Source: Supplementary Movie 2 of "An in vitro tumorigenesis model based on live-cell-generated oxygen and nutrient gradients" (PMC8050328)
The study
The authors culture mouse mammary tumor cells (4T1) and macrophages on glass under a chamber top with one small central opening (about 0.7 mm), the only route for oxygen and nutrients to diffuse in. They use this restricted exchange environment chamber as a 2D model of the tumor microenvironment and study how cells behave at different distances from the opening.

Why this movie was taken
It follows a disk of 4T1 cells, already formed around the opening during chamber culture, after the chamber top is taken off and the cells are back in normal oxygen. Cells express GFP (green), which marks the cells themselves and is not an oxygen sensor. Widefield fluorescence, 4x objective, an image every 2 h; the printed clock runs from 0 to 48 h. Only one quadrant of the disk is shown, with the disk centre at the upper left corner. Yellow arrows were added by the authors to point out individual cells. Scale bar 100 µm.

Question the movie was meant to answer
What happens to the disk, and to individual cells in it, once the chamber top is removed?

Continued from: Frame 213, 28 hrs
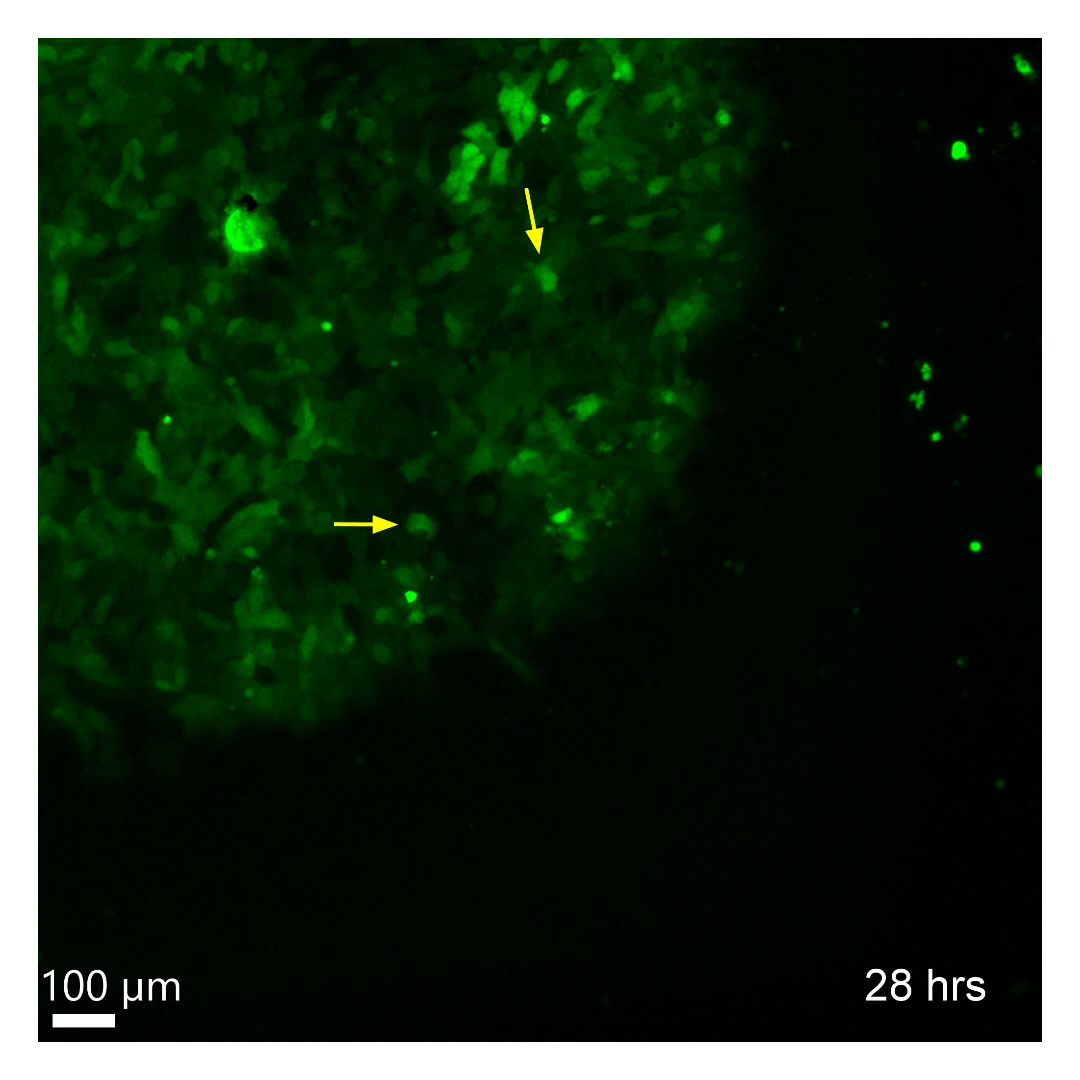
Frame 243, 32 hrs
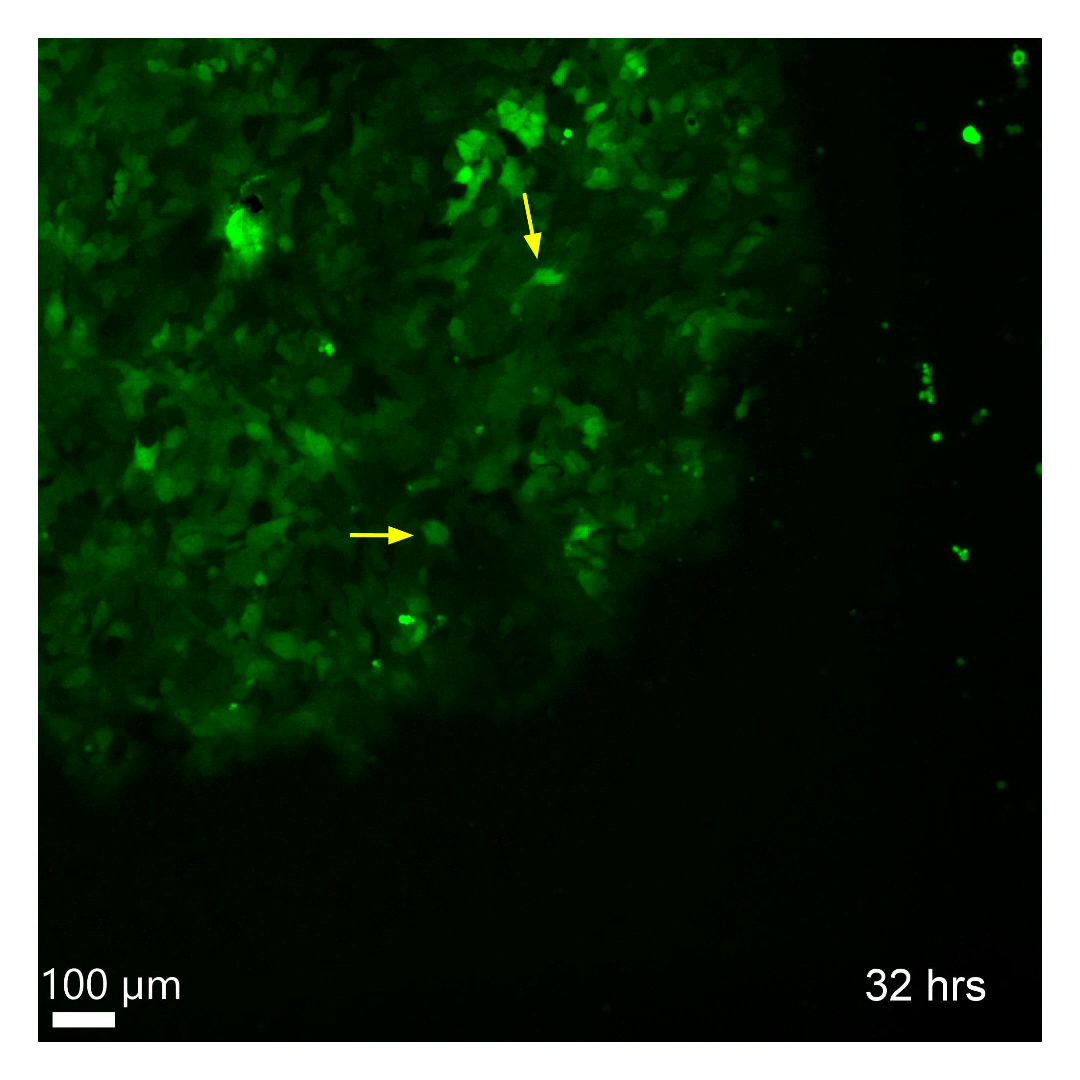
The sheet keeps invading, but for the first time the arrowed cells fall behind its front. The rim gains roughly 40 to 100 µm in 4 h, unevenly, with the largest gains on the side flank and where the spindle cell projected at 28 h. That spindle can no longer be distinguished, so it may have led locally or simply been overtaken.

The lower arrowed cell moves only about 25 µm, nearly all after 30 h, when it retracts a process and becomes compact. The upper one elongates and swings its long axis but makes almost no net progress, so it is active yet probably hemmed in or not persistently polarized. Bright cells nearer the rim travel about 35 to 45 µm, while the deep clump stays put. The zone between followers and rim must therefore be widening, through spreading, rearrangement or division; none can be singled out here.

Outside, one round body breaks into pieces, consistent with cell death.

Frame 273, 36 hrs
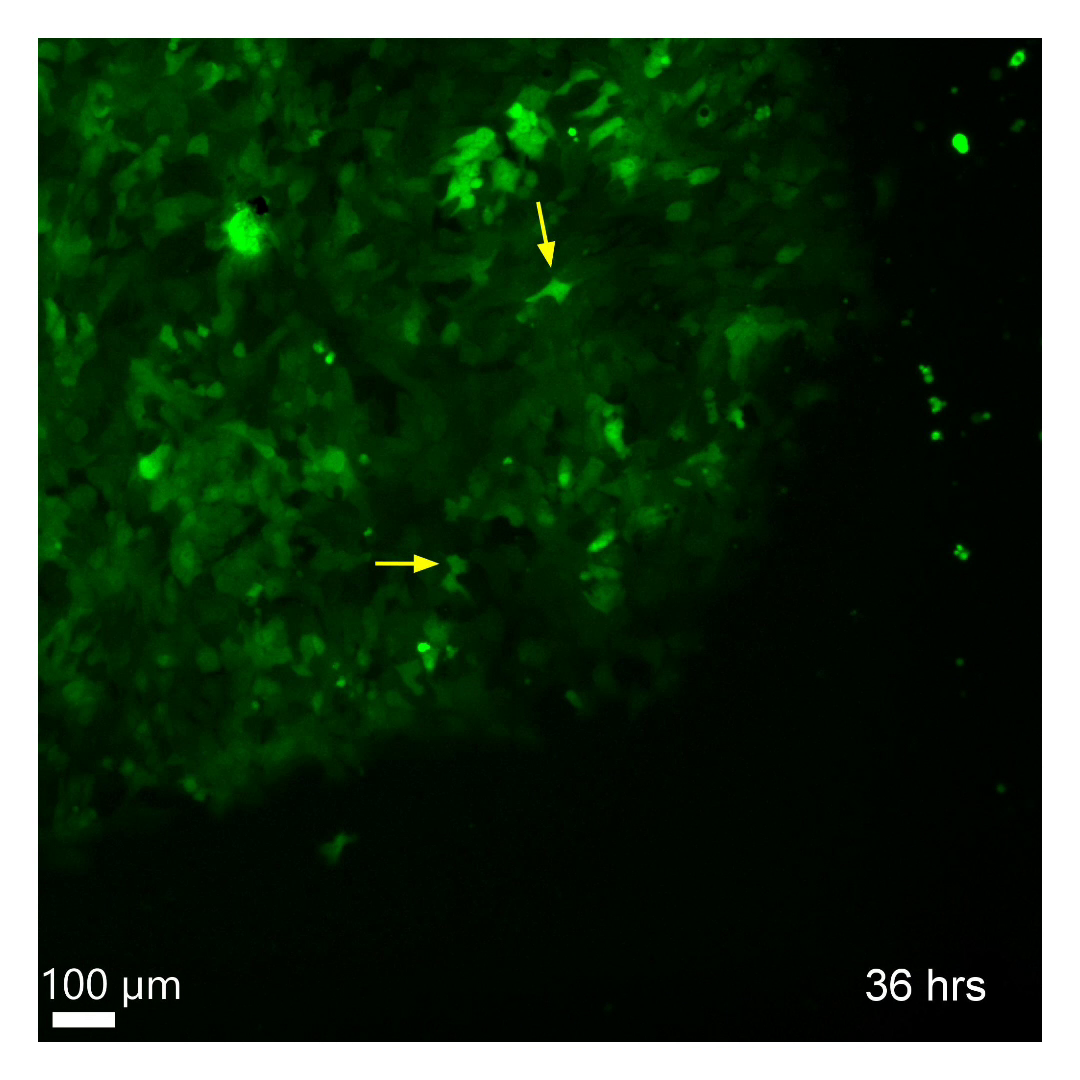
The advancing sheet now releases its first clear single cells. By 34 h a faint, elongated cell lies just beyond the lower rim, next to where a small bulge stood at 32 h, so it probably broke from the sheet there, though its origin falls between images. By 36 h it is brighter and branched and about 70 to 80 µm farther on, roughly 35 to 40 µm/h, outpacing the front. Its spread shape suggests crawling rather than drifting debris. The rim behind it advances less, so this cell is escaping its neighbours, not visibly pulling them. On the side flank a dim spindle also stands clear of the margin at 34 h, but by 36 h it lies against the edge, and another lies just off the edge at 36 h. Leaving the sheet is therefore not always lasting.

Elsewhere the sheet stays cohesive and gains roughly 40 to 100 µm in 4 h, so collective migration still dominates. The lower arrowed cell resumes, travelling about 65 µm outward while elongating and branching; its earlier lag was temporary. The upper one advances only about 25 µm, compact at 34 h and then drawn out with a long process, so it is probably still repolarizing among crowded neighbours. The deep clump stays put, and outside bodies found no colony.

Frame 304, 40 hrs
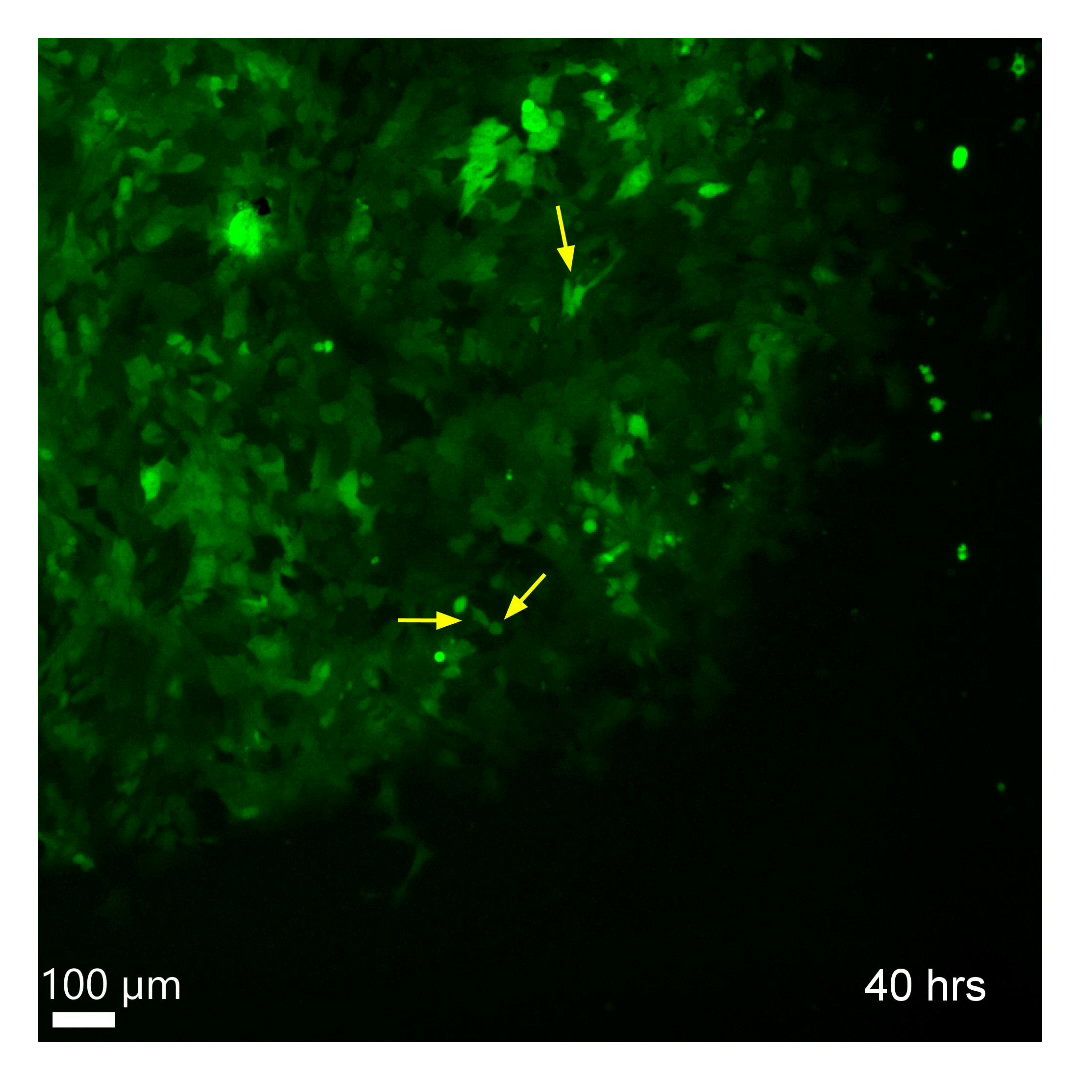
The cells are now probably dividing as they migrate, the first good evidence that proliferation helps fill the enlarging disk. The lower arrowed cell is one stretched body at 38 h and a dumbbell-like pair at 40 h, roughly 80 to 90 µm outward of its 36 h position. The authors mark it with two arrows, so these are probably daughters separating, although mitosis itself falls between images. The upper arrowed cell rounds up with a long process at 38 h, then shows two narrow lobes side by side at 40 h. It may also be dividing, but retraction and respreading could look similar. Nearer the rim, another cell appears as a bright ball at 38 h, with spread cells there again by 40 h, consistent with mitotic rounding.

The rim still gains roughly 40 to 90 µm. The probable escaped cell travels mostly along the margin, about 30 µm/h. At 38 h it is drawn into two swellings joined by a thread, one stretched cell or a dividing one; by 40 h a chain of elongated cells connects it with the sheet, so it has not left for good. The side flank loosens too: a faint elongated cell, its origin unseen, lies roughly 100 µm out on bare glass at 40 h.

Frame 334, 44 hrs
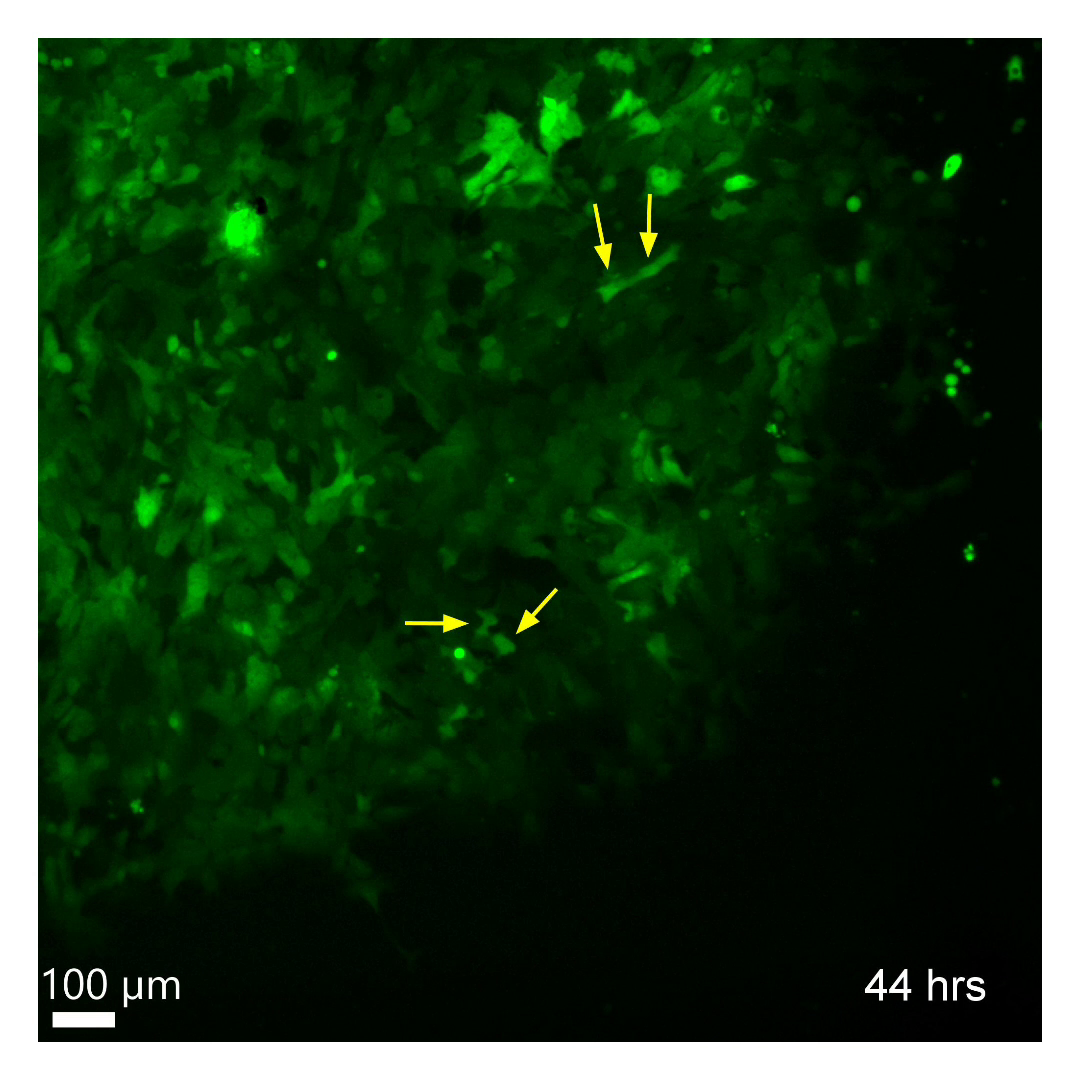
Migration continues, and the case for division strengthens. The lower pair lies close together as one angular shape at 42 h, then forms two distinct flattened bodies by 44 h, as expected of daughters respreading after mitosis. Their joint outward progress is only about 15 to 25 µm, so respreading may have paused their crawling. The upper cell does not simply fuse back into one body: at 42 h it is a strand of three swellings separated by narrow necks, and by 44 h a strand about 150 µm long with two thick parts and a clear waist between them. The authors now give it two arrows; two daughters end to end fit well, though no gap yet rules out one long cell.

The sheet's mode of advance is changing. Its rim gains roughly 40 to 100 µm, but along the side flank cells now reach out as one-cell-wide strands about 200 µm onto the glass, with bare gaps opening between them. At the lower rim a chain of cells links the probable escaped cell to the sheet, and a thin process there extends about 100 µm onto bare glass.

Round bodies beyond the flank shift outward as strands touch them, perhaps pushed. One oval body becomes pointed, possibly a survivor beginning to spread.

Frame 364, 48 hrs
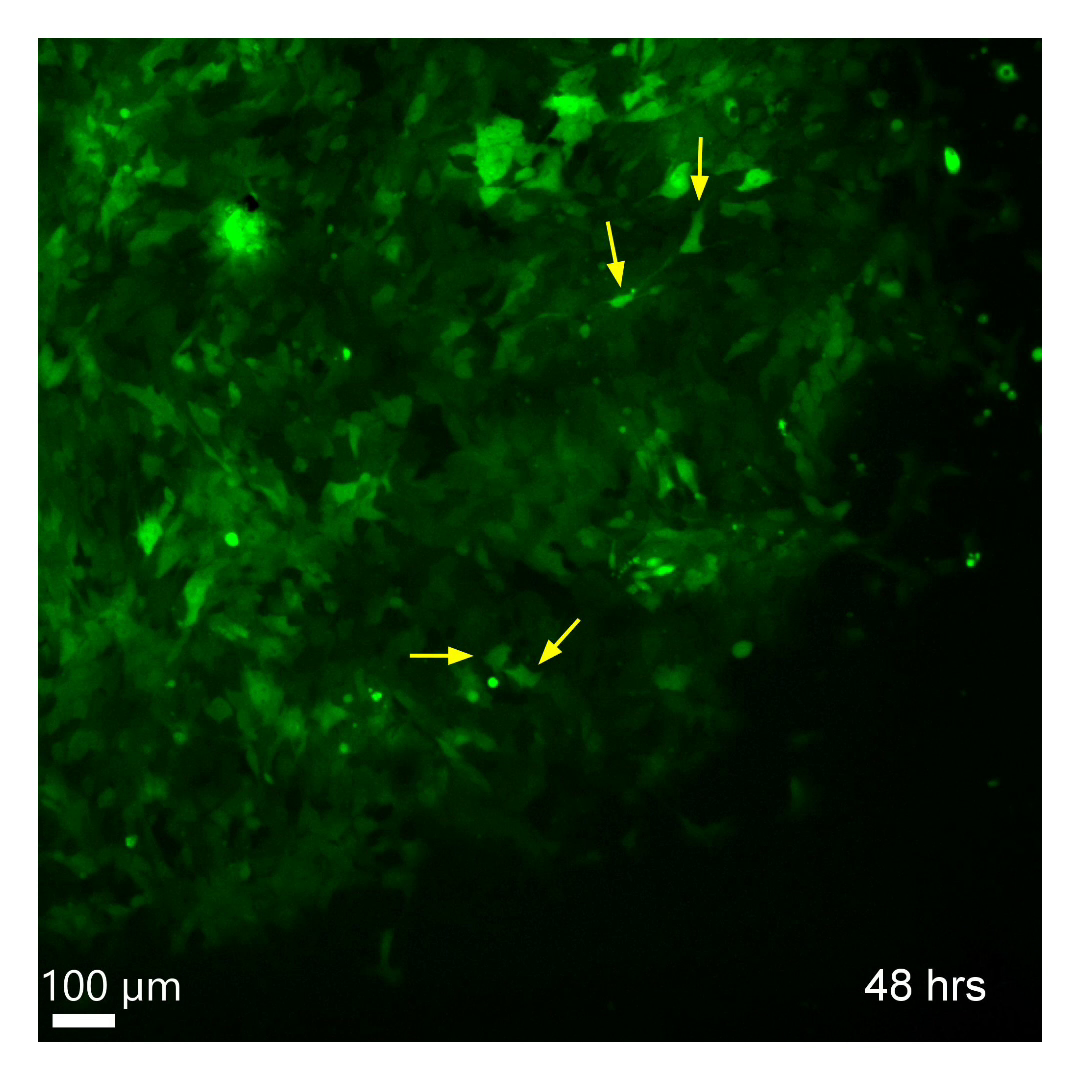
The upper arrowed strand has resolved into two cells, so division is now the best reading of it. By 46 h two bodies with their own processes lie about 125 µm apart, joined by a thin thread; by 48 h they are about 155 µm apart, the thread still visible. They are probably daughters crawling apart. The thread could be a late bridge or retraction fibre, or a tether: 4T1 cells pulling away from a neighbour are known to stay joined by thin, E-cadherin-anchored tethers from 20 to over 100 µm long [PMC5862898]. The lower pair stays close and resumes its outward crawl, about 55 µm, so its pause was temporary.

The rim gains roughly 30 to 100 µm, except on the side flank, where a dense line of bright cells holds almost still at the base of a bare bay while loose strands extend on both sides. Several elongated cells lie just beyond the rim with no visible link, so single-cell escape is becoming more common. The pointed outside body is oval again and has not moved, which weakens my suggestion that it was a survivor spreading.

Over 48 h, the disk's boundary proved reversible: the sheet expanded outward mainly by collective migration, probably helped by division, while the deep clump stayed put.

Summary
The disk was set by a supply limit that its own cells helped create. Under the chamber top, 4T1 cells probably consumed oxygen and nutrients faster than the opening could deliver them farther out; in the authors' companion movie the disk forms as outer cells are lost and the colony's outline draws inward. At 0 h the sheet is about 0.83 to 0.95 mm in radius with mostly round bodies outside. With the top removed, it reclaimed the bare glass. Its rim gained less than 10 µm by 4 h and about 50 µm by 8 h, then advanced at roughly 10 to 18 µm/h without slowing, reaching about 1.5 mm by 48 h and covering nearly three times the starting area. Migration was mainly collective: arrowed cells behind the rim also moved outward, repeatedly elongating and rounding as they changed direction, while a deeper bright clump stayed put. By 40 to 48 h both arrowed cells had become pairs, probably by division. Single cells stood off the margin from 34 h, some rejoining it, and by 44 to 48 h the side flank had frayed into strands. Outside bodies founded no visible colony.

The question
Once the top is removed, the disk expands; its boundary does not hold. The 0, 20, 28, 36 and 48 h frames show this clearly in this quadrant. Arrowed cells migrate, with net displacements of roughly 400 and 500 µm, change shape, and are each marked as two cells by the end. Division is the best reading and is the authors' own, but 2 h sampling missed mitosis, and GFP in every cell makes identities uncertain in the crowd. The movie does not show whether restored oxygen, nutrients or waste removal releases the cells, because it measures none of them and includes no covered disk; the authors report that covered disks stay stable for at least 28 days if the medium is refreshed.

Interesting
First, the slow start. Cells may need hours to recover from starvation before rebuilding adhesions and protrusions, or removing the top may have disturbed them. Alternatively, motion may simply need time to spread inward from a new edge, as in unstarved mammary tumor sheets [PMC4109844]; here it is confined to the outer band at 4 to 8 h and reaches deeper by 10 to 20 h. I am fairly confident in the lag, not its cause or exact length, because the 2 h image repeats 0 h. Restoring oxygen or nutrients separately, with faster imaging and a never-starved disk, would test this.

Second, speed rises outward across the whole sheet: close to zero within about 0.5 mm of the centre and roughly 9 to 11 µm/h in the outer band, after the start. Such flow should thin the sheet, yet total GFP signal rises about 2.6-fold as area nearly triples, so signal per area hardly falls. Division refilling the sheet fits, but GFP needs oxygen to become fluorescent [PMC3439463], so reoxygenated cells might also brighten. I am confident of the gradient, less so of growth. Nuclear tracking, traction force microscopy and blocking division would separate these.

Third, the edge loosens late, with strands and separate elongated cells by 48 h. Junctions may weaken as crowding falls: 4T1 cells hold less E-cadherin when sparse and then travel in loose, tethered clusters [PMC5862898]. Starvation may instead leave a lasting invasive state, and faint links could be missed. I am fairly sure of the loosening, unsure of its cause. E-cadherin imaging and a never-starved disk would test it.

